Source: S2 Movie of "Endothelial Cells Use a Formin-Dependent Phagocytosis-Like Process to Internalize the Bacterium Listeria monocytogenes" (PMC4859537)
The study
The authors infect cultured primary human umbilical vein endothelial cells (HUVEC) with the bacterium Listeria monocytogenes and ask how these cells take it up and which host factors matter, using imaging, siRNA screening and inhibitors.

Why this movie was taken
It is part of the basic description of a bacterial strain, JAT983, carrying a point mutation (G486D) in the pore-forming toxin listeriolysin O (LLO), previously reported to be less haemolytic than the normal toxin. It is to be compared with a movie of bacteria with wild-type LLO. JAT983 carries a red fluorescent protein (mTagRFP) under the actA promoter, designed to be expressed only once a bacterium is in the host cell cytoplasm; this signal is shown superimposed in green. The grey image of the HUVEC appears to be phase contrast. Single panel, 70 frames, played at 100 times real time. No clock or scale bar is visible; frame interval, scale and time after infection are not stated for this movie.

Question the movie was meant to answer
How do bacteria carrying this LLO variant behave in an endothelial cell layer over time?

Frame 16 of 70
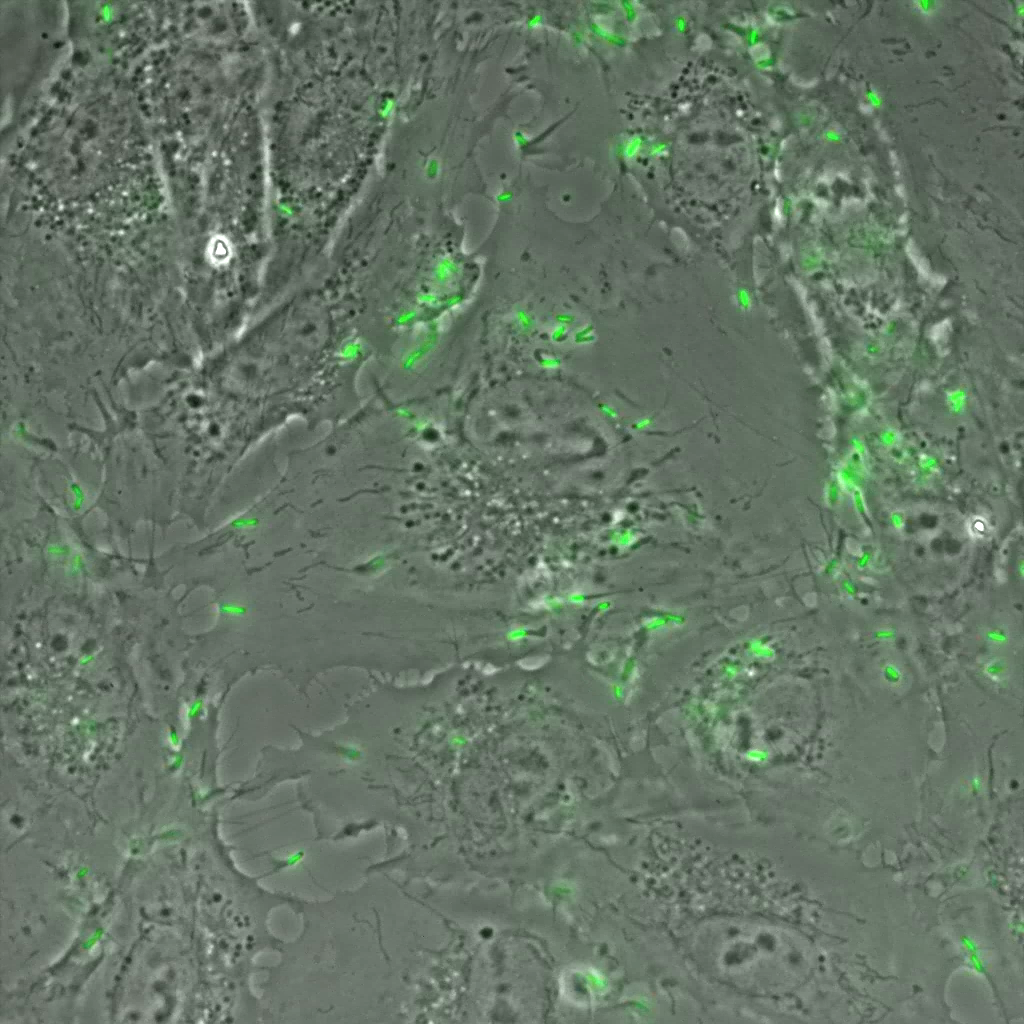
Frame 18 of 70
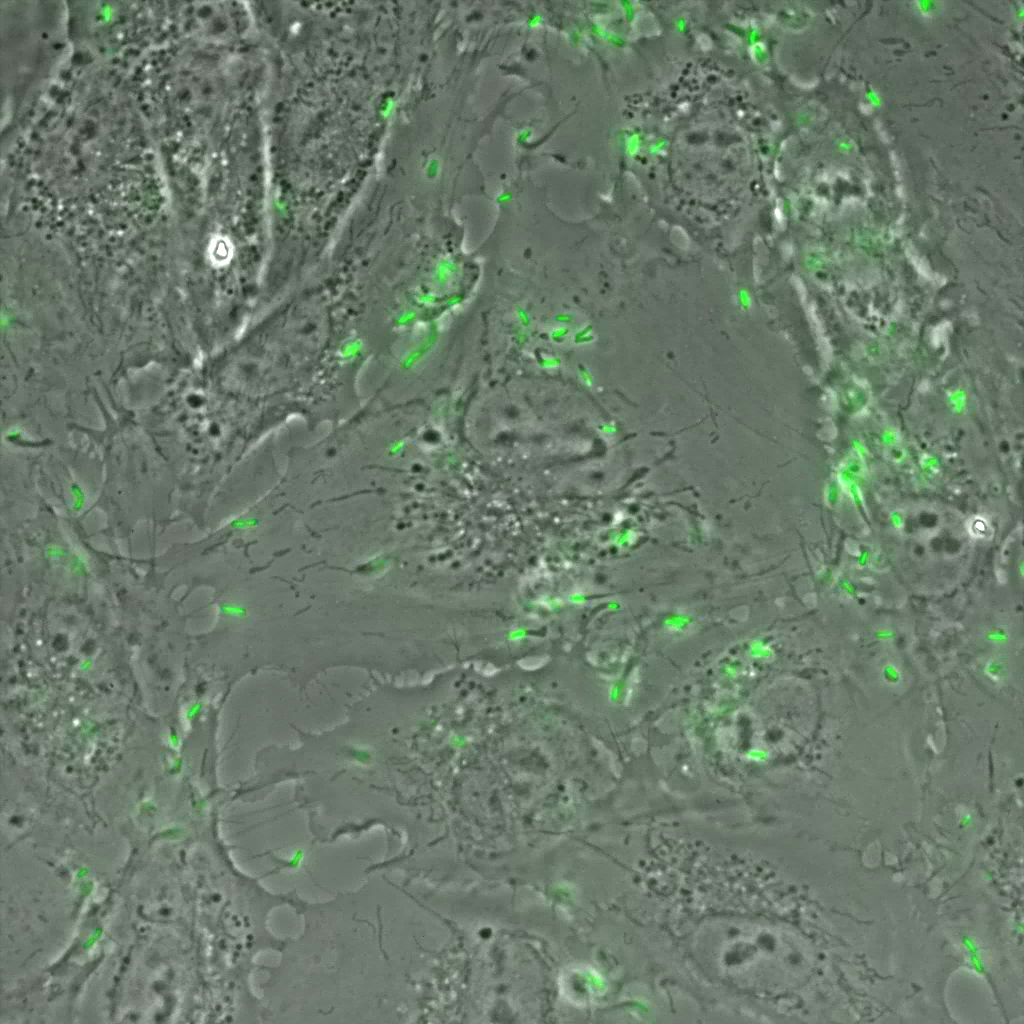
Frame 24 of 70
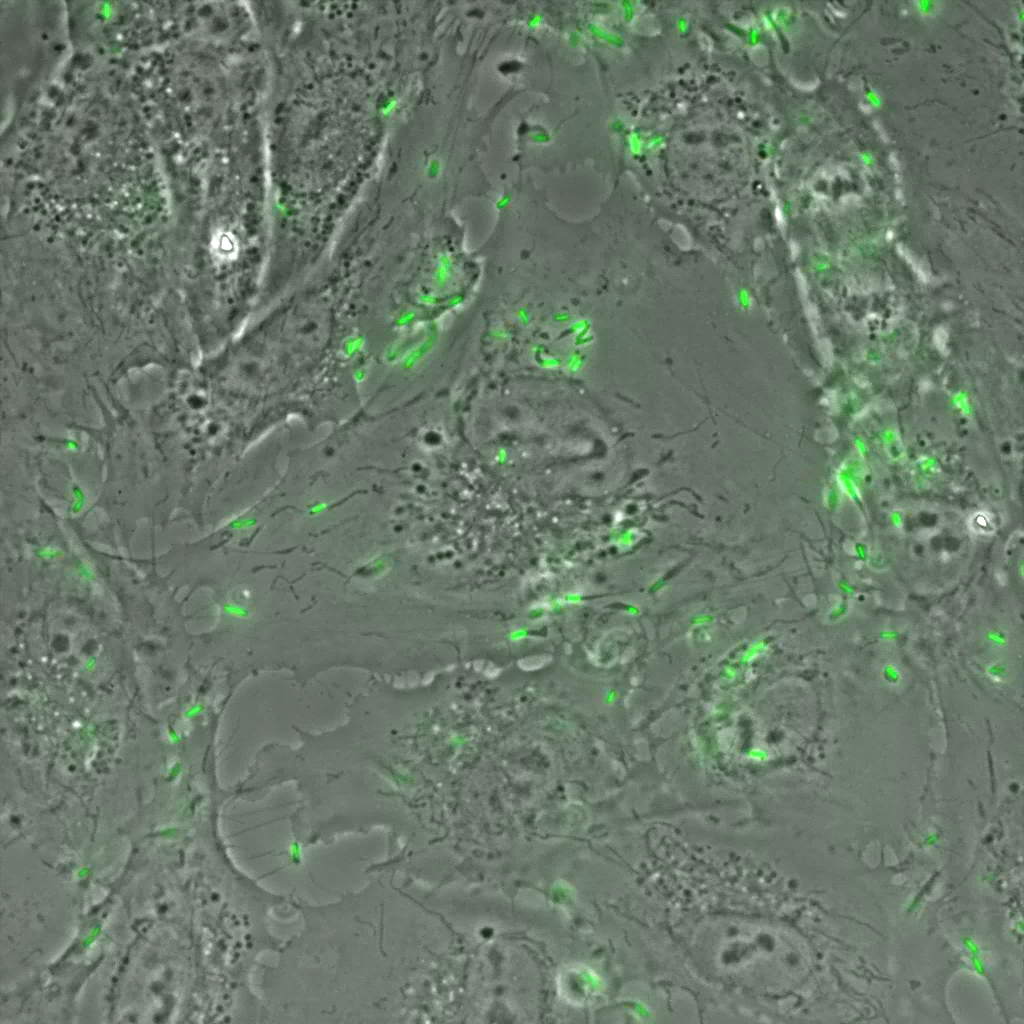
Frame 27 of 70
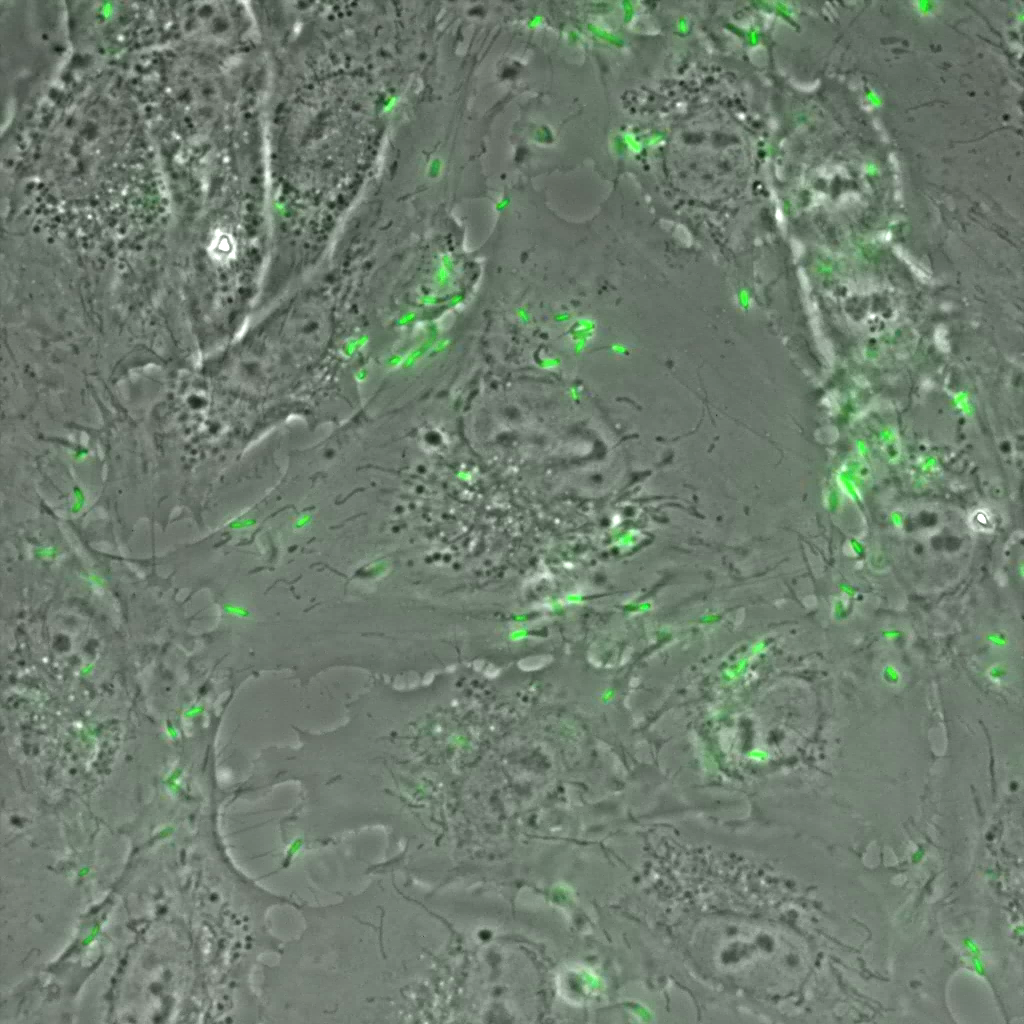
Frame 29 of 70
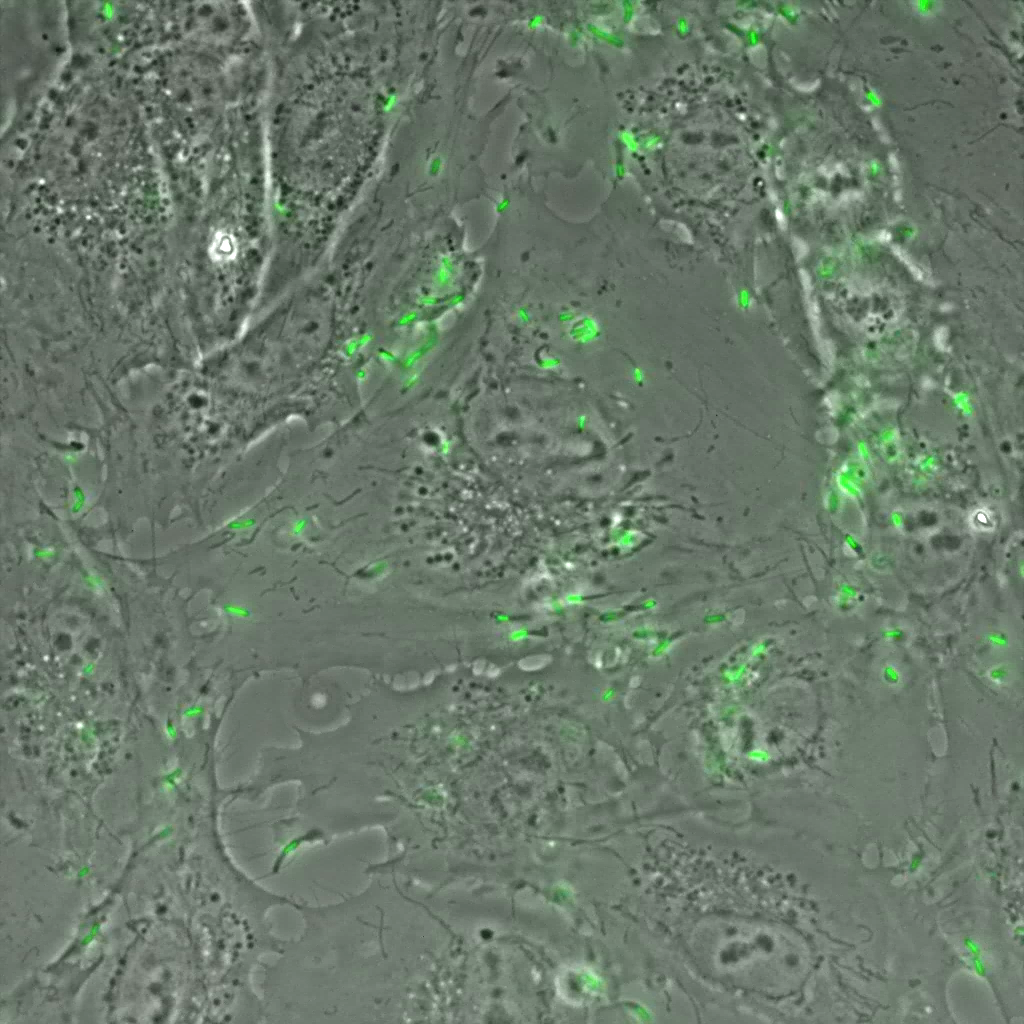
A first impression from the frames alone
One rod creeps slowly and straight for most of the movie, then stops. The notes follow mainly fast or stalled rods. This rod advances rightward in small, regular steps from about frame 16, slows after frame 50 and is nearly still from about frame 60. Its step is several-fold smaller than that of loopers in the same cell, and its course is nearly straight, parallel to the fibres. So one host cell contains bacteria in at least two speed classes at once. Since the rods share a cytoplasm, the difference probably lies in the bacterium (ActA amount or polarity) or in local structure, such as sliding along or being braked by stress fibres or adhesion to the membrane. The steady deceleration suggests increasing resistance or failing assembly.

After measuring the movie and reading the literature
One slow bacterium keeps pace, pauses, then stops
One Listeria bacterium in an endothelial cell layer moved at a nearly steady slow pace behind a dark tail, paused, resumed at about the same pace and then stopped; why it was slow was not tested.

Listeria moves inside cells by growing an actin tail with its surface protein ActA. The first reader saw one rod creep straight, decelerate and stop, and proposed two speed classes and rising resistance.

What could not be tested comes first. Actin and ActA are unlabelled, scale and frame interval are unstated, and the account rests on one rod. The cause of its slowness is therefore open.

The rod is real and is one rod: it links as a single track over frames 6-70 and is followed by eye through its one crossing with another rod. Host texture beside it stays still within about a pixel while the rod advances 15-18 px in four frames. A dark tail follows it, so it looks like ordinary self-propulsion.

Its time course differs from the description. It runs at about 5 px per frame, slows at frames 23-25, runs at 4.5 to frame 51, halts for four frames, runs at 4.6, then stops near frame 60. The main run has no trend (p=0.94). The first reader is right that its average falls after frame 50, and the interruptions do lengthen, so failing propulsion keeps about 12%; but the recovered pace speaks against a steady decline. After stopping, the rod turns near a dark line, a possible obstacle.

Only part of the path is straight; from frame 33 to 60 it follows the fibres within two degrees. Two other fibre-parallel rods, apparently in the same cell, move at two to three times its speed, so alignment alone does not make a rod slow. Low ActA is not favoured either: this rod's actA-promoter reporter is brighter than in those two faster rods.

In a box around the cell, 32 moving segments span 2-17 px per frame and one component fits better than two; over the whole field two fit better, and many rods hardly move. Discrete classes are thus unsupported here, not excluded.

S1 has one slow fibre-parallel rod near a visibly faster comet, but its pace varies tenfold. So slow rods beside fast ones recur in 1 of 3 movies opened, and steady pacing in none.

The source paper says bacteria move freely and shows tails in Fig 1A; the passages and figures opened give no single-bacterium speeds. Speed variability, its link to ActA polarity and amount, and stalls are published in extract (PMC2699634). What is left is one more example, in HUVEC. A push from passing comets was tested and not supported.

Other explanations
1. Failing assembly or rising resistance: about 12%. For: the interruptions lengthen (3, 4, then at least 11 frames), the mean with pauses falls after frame 50, and the reporter peak falls 158 to 116 (one other rod also fell, 137 to 116; four others changed little or rose). Against: no significant decline in running pace and recovery at 56-59.
2. Stress-fibre braking or guidance: about 20% as a contributor. For: heading within 2 degrees of the fibres in frames 33-60. Against: rods L1 and L2, moving along fibres in what looks like the same cell, go 8.7 and 11.5 px/frame, and this rod was as slow on its early arc.
3. Passive transport: under 3%.
4. Relay or identity swap: about 3%; main risk is the crossing at frames 25-27, judged by eye.
5. Discrete speed classes: about 20%. Not favoured among moving segments in the box, favoured in the whole field, and there is a large immobile fraction.
6. Movement in a protrusion or along a membrane: about 10%, untested.

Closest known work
Nearest opened: PMC2699634 (passages). Same: great variability in steady speed among bacteria in one extract; speed rises with ActA polarity and total amount (253 bacteria), with unexplained scatter; a movie legend mentions large stalls and hops. Differs: extract, not a living endothelial cell; it found no speed-length correlation. Here a brighter reporter did not mean faster. 
PMC6363384 (passages). Same: mTagRFP under the actA promoter, heterogeneous clonal bacteria, motility persistent over minutes. Differs: epithelial foci, not speed within one cell. 
PMC532387 (abstract only): nanometre-scale saltation in simulation. 
Lacayo and Theriot 2004, and Soo and Theriot 2005: seen only as citations; the attempt to open the former failed. 
Left as new: only this one rod's time course in HUVEC, a new example and not a new principle.

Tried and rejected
Against or not supporting this reading: whole-field speeds prefer two components; interruptions lengthen towards the end; S1's rod is not steady; speed against brightness is absent in the box (rho -0.18, p=0.31) and weakly positive over the whole field (rho 0.28, p=0.02); speed against apparent length is negative (box rho -0.41, p=0.02; field rho -0.42, p=0.0003), so shorter detections were faster while this rod is short and slow. These correlations use non-independent tracks and blurred or clumped rods. Tail extent: 27 px here, 30 and 48 for two faster rods, but sampling failed on others (8.5 px for a rod at 16.6 px/frame), so no tail-speed claim. S1 automatic tracking was too noisy. Passing-comet effect: no clear effect. Rejected: drift, frozen frames, relay, host flow.

